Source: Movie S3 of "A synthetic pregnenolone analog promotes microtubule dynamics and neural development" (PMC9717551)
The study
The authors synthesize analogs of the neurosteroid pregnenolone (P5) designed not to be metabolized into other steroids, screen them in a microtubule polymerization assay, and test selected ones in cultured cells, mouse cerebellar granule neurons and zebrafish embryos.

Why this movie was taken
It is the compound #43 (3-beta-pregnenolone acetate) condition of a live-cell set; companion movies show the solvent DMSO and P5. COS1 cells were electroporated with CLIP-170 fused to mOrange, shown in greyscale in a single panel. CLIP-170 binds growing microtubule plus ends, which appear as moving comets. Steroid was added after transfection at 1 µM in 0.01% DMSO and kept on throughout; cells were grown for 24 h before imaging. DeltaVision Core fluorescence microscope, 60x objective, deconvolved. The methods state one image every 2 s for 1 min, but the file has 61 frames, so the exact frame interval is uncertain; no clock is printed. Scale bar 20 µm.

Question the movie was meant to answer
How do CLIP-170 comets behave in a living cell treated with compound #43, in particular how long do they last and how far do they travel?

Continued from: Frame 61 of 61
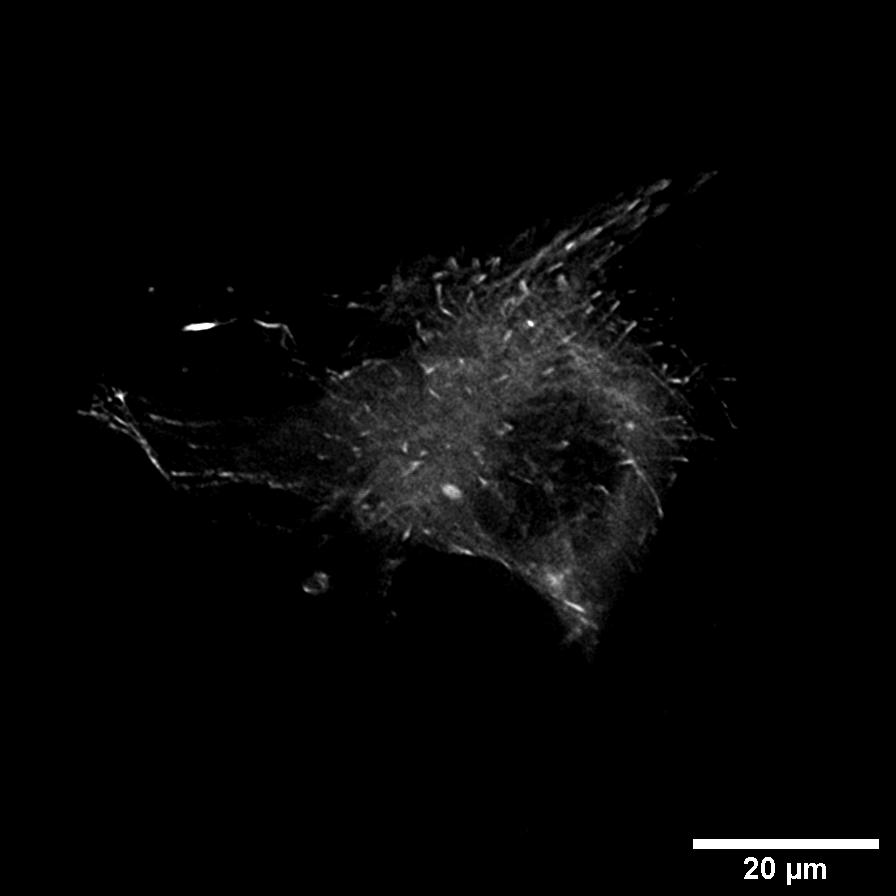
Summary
Microtubules grow when tubulin adds at their plus ends. CLIP-170 caps those ends and leaves the older lattice behind, so each comet marks a growth site. In this cell, already adapted to #43, growth continued through all 61 frames (about 1 min at 1 s per frame, 2 min at 2 s), while the label bleached by about a third. Comets were crossing the nucleus and filling the protrusions in frame 1. Short comets clustered beside the nucleus in frames 15–18, probably near the centrosome. One end ran along the right-hand margin from about frame 12, turned into the thin lamella and lost its cap around frames 32–33. Comets crowded that margin in frames 28–29, then thinned along its lower part by frame 33, while newer ones spread through the left and upper cell body. Some runs faded inside the cell (by frames 40 and 61); others neared the margin, where ends bent or stalled. By frames 54–57 a second end had followed an earlier one along the same track. Comets met and deformed the bright body in frames 38–47. That body shifted about 3 µm toward the nucleus overall. The stationary bar in the side process persisted.

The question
Partly. Typical comets could be followed for about 5–6 frames and 2–3 µm, at a median near 0.55 µm per frame. Some lasted far longer: one for about 20 frames and 16 µm (frames 12–32, with one ambiguous crossing), another for at least 15 frames and about 7–8 µm (frames 34–49). Many runs are minimums, because crossing paths, shared tracks, lattice label and defocus break or join them, and the uncertain interval prevents firm lifetimes or speeds.

Followed the same way, the DMSO and P5 companion cells give similar medians: 5–6 frames, 2–3 µm and 0.5–0.6 µm per frame. Runs of ten frames or more were generally somewhat commoner in the P5 cell, but the difference between #43 and DMSO depends on how strictly comets are linked and vanishes with the strictest bright-comet selection. With one cell per condition, differing in shape and brightness, these movies do not show that #43 prolongs or extends growth, nor rule it out.

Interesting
First, the labelled tip of the upper protrusion reaches about 8–9 µm farther by frame 61, while the lower border retracts roughly 1.5–4 µm depending on place. The advance is clear; whether the membrane extended or microtubules entered an existing thin process is not. A membrane marker imaged with CLIP-170 would decide, and comparison with more DMSO cells would test any link to #43.

Second, the bright body stretches when comets reach it and becomes compact again by frame 49. CLIP-170 patches in other overexpressing cells behave this way and have condensate properties [PMC8664194]; the DMSO cell also has bright bodies. Confidence is good for the shape change, moderate for the identity. Photobleaching recovery would test it. The bar in the side process also keeps CLIP-170 without advancing, and may be a stable bundle or another patch.

Third, a second end retraces a track near the right-hand margin, stalls, and the curved track stays labelled at frame 61. The follower was already present by frame 49, while the first end was still capped, so guidance by an existing microtubule is more likely than rescue. Two-colour tubulin and EB imaging at faster intervals would confirm it.

